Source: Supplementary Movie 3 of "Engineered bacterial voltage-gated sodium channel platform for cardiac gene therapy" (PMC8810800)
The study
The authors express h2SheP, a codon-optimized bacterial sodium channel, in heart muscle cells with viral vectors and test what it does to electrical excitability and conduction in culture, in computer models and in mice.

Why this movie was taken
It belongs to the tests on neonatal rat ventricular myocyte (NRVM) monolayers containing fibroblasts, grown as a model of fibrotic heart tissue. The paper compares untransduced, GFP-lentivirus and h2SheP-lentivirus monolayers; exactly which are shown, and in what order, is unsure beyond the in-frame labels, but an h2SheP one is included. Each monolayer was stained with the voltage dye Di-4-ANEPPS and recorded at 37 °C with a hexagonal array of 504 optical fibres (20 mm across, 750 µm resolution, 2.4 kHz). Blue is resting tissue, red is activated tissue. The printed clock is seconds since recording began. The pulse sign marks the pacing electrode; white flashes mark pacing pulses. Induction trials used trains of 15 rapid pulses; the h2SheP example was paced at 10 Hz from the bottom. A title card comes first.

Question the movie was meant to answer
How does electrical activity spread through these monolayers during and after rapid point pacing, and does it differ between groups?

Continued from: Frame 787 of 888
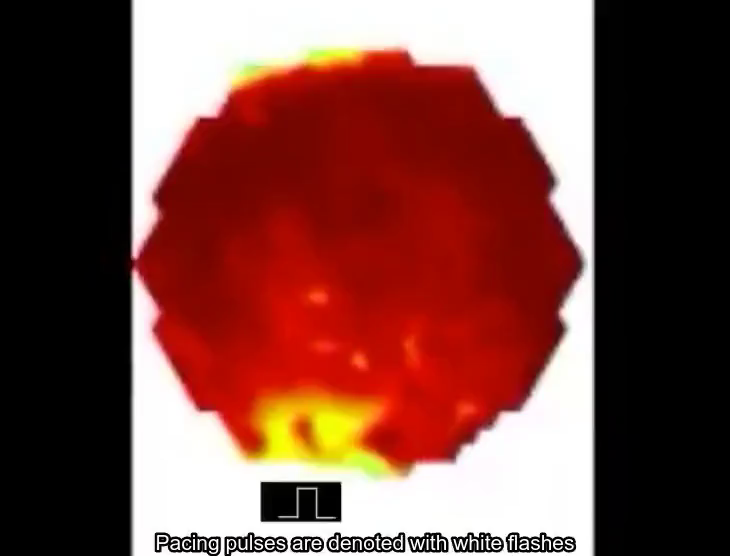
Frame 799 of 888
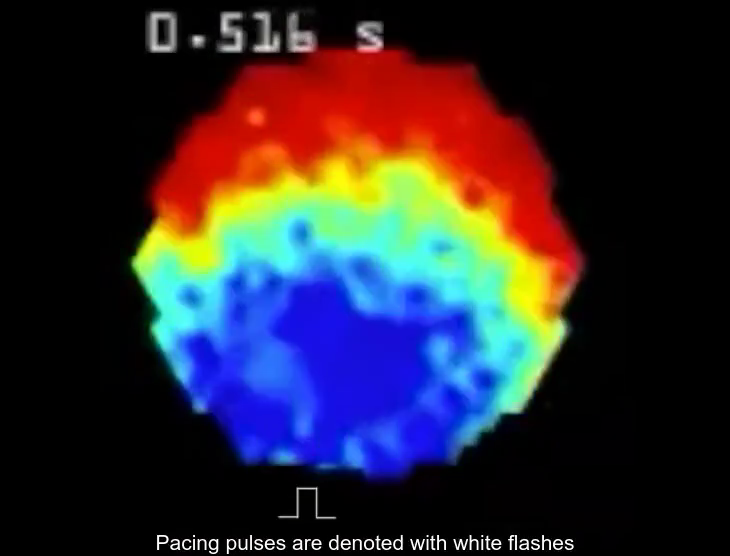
The BacNav-expressing myocytes refuse this pulse on every side, and the sheet goes on recovering. After the flash no front leaves the electrode. Instead repolarization sweeps outward from it, from about 7 mm out at 0.483 s to nearly 15 mm at 0.516 s, leaving most of the nearer half at rest. Small patches at the electrode edge stay slightly depolarized but excite no neighbours, so they are probably late recovery or a failed local response.

This was the outcome expected from the timing. With launch near 0.367 s, myocytes beside the electrode stayed depolarized for roughly 100 ms, about one pacing interval, so the pulse probably met sodium channels still inactivated. The tail is ragged and lags toward the right, but no front is there to break on it. It travels at roughly 20 cm/s or slightly more, close to the front's speed, suggesting fairly uniform action potential duration across the sheet.

A second dropped pulse supports alternate-pulse capture; the next is due near 0.567 s.

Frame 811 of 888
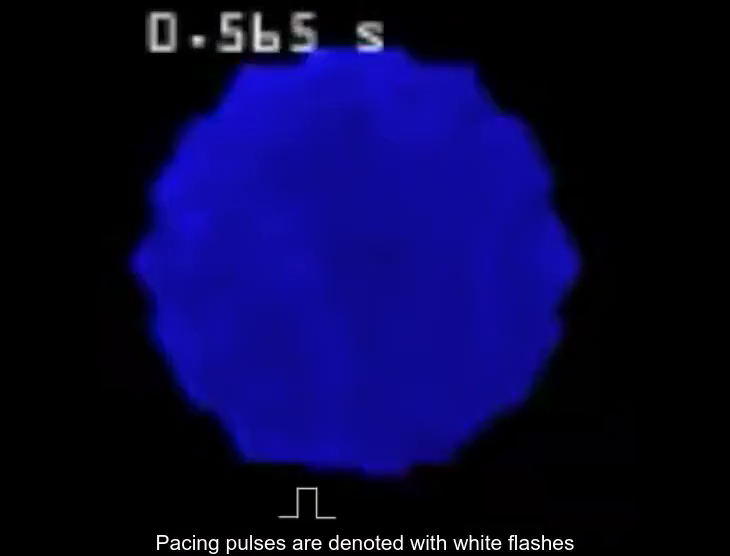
The BacNav-expressing myocytes finish recovering together, and the whole sheet is at rest by 0.565 s. The refused pulse has left nothing behind: no front formed, and the slightly depolarized patches beside the electrode faded within about 20 ms, so they were probably late repolarization.

Repolarization kept the order of activation. It swept to the far edge at roughly 20 cm/s, the rightward lag evened out by about 0.54 s, and the last myocytes to recover were on the far left margin, near the last sliver to activate. Far-edge cells were therefore depolarized for roughly 90 ms, close to the estimate beside the electrode. The tail is jagged only over a millimetre or two, perhaps where fibroblasts load the myocytes, so no large refractory island remains for a later front to break on.

This differs from the first sheet, where block left a surviving limb that re-entered. Pacing may not be over, however. The pulse due near 0.567 s should meet recovered tissue and capture if alternation holds.

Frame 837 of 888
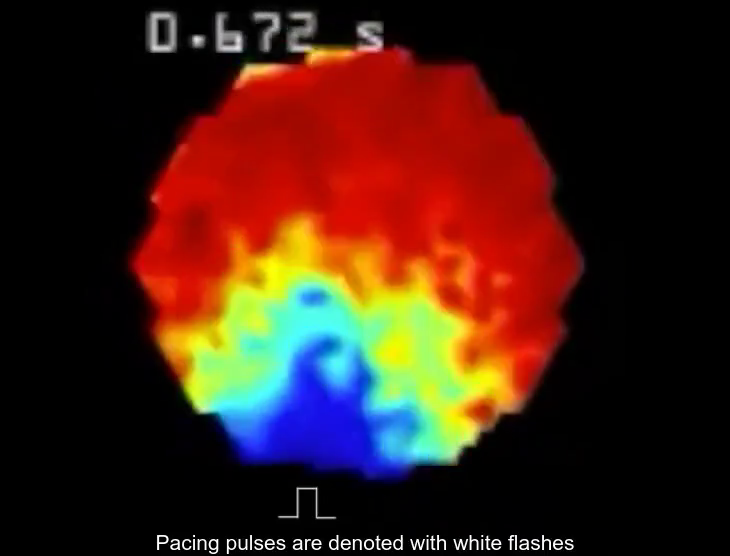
The BacNav-expressing myocytes capture the pulse flashed near 0.57 s, as alternation predicted. The flash finds the whole sheet at rest. A front has just left the electrode by 0.581 s and crosses unbroken, reaching the far edge by 0.672 s except for a last sliver on the left. Its launch comes about 200 ms after the previous one, so one captured beat per two pulses now fits well. The front travels at roughly 20 cm/s, matching the previous captured beat and faster than the one-to-one beats, probably because rested myocytes offer more available sodium channels.

Recovery is less orderly than activation. A wedge of tissue beside the electrode loses depolarization early, from about 0.606 s, suggesting a locally weak or shortened plateau. By 0.672 s it rests several millimetres out, while its flanks, especially the right, are still repolarizing. At the train's rhythm a further pulse was due near 0.667 s, but no flash marks one, so the pulse near 0.57 s may have been the last. The uneven recovery beside the electrode is therefore probably not being tested by a new stimulus.

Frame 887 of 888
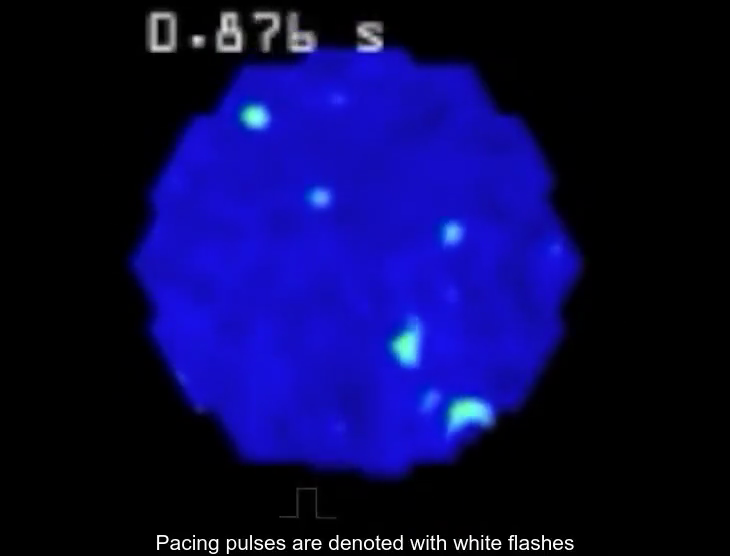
The BacNav-expressing myocytes return to rest, and no wave circulates. The tail keeps moving outward at roughly 20 cm/s; its lagging flanks recover after about 0.704 s, and the far edge last, just after 0.737 s. The early-recovering wedge beside the electrode gave no foothold for reentry.

No further pulse is flashed, so the one captured near 0.57 s was the last shown. The absence of fronts after it is the expected silence of an unstimulated sheet and not another refused pulse. The roughly 0.13 s of quiet is informative because a rotating wave would keep some tissue active throughout. Scattered fixed spots strengthen slowly without exciting neighbours, more like baseline drift than firing.

Here, every front that left the electrode stayed whole, pulses that arrived too early died beside it, and the sheet fell silent after the last pulse. In the first sheet the last pulse's front broke and kept rotating. Faster conduction and clean block near the electrode are consistent with BacNav's added current, though this is one example, and the two sheets were paced at different rates.

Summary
Myocytes pass excitation through gap junctions, and each front needs sodium channels ahead of it to have recovered. Without BacNav, the myocytes captured five marked pulses at about 8 Hz, carrying waves at roughly 9–10 cm/s with a short depolarized band (4–5 mm at 0.000 s). The left side of the front lagged further with each beat. The front from the last pulse, near 0.52 s, split about 2 mm from the electrode at 0.60 s; its left limb died by about 0.68 s, probably in unrecovered tissue. The other limb curled round and by 0.81 s had re-excited the blocked side. Rotation then recurred every 155–175 ms with no further pulse and was still active at 1.253 s, about 0.73 s after the last one.

With BacNav, paced at 10 Hz, the myocytes first followed one-to-one at 15–17 cm/s, then refused the pulse near 0.270 s. Pulses near 0.368 and 0.57 s captured, and their fronts crossed unbroken at roughly 20 cm/s; the one near 0.467 s launched nothing. The last wave cleared just after 0.737 s, with no reentry through 0.876 s.

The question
For these two recordings the movie answers it. Without BacNav, excitation spreads as waves from the electrode until the last paced front breaks and rotates, and reentry outlasts pacing (frames 241–549). With BacNav, fronts are faster and whole, pulses that meet depolarized tissue beside the electrode are refused on all sides, alternate pulses are captured, and the sheet becomes quiet (frames 671–887). BacNav tissue stayed free of reentry despite the faster train, but each recording is a single example, the rates differ (8 against 10 Hz), and the first sheet's exact control type is not established. The link to BacNav current is consistent but untested here, since coupling and fibroblast content could differ.

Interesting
1. Speed separates the two sheets more clearly than action potential duration. At half height of the displayed signal, myocytes without BacNav stay depolarized about 50–60 ms during pacing and 70 ms during reentry; with BacNav about 70, 90 and, on the last beat, 60 ms. In other cardiomyocyte cultures a related BacNav raised conduction velocity from about 16 to 26 cm/s without altering duration [PMC5071848]. Confidence is moderate, since the display may be normalized; measure both in raw traces at matched captured intervals.

2. The switch to alternate capture follows a lengthened action potential beside the electrode, from about 75 to 95 ms, so the next pulse falls on depolarized cells. This may act as a filter that protects distant tissue. Confidence is moderate for the pattern, low for protection; vary pacing rate and stimulus strength, with microelectrode recordings near the electrode.

3. Recovery is patchier than activation: far-edge patches recover late without BacNav, and a wedge near the electrode recovers early with it. Without BacNav the blocked side had about 10 ms less rest than the conducting side on earlier beats. Local fibroblast loading or coupling could set this. Confidence is low on cause; stain the same sheets for vimentin, connexin-43 and the channel, then register these to recovery maps.

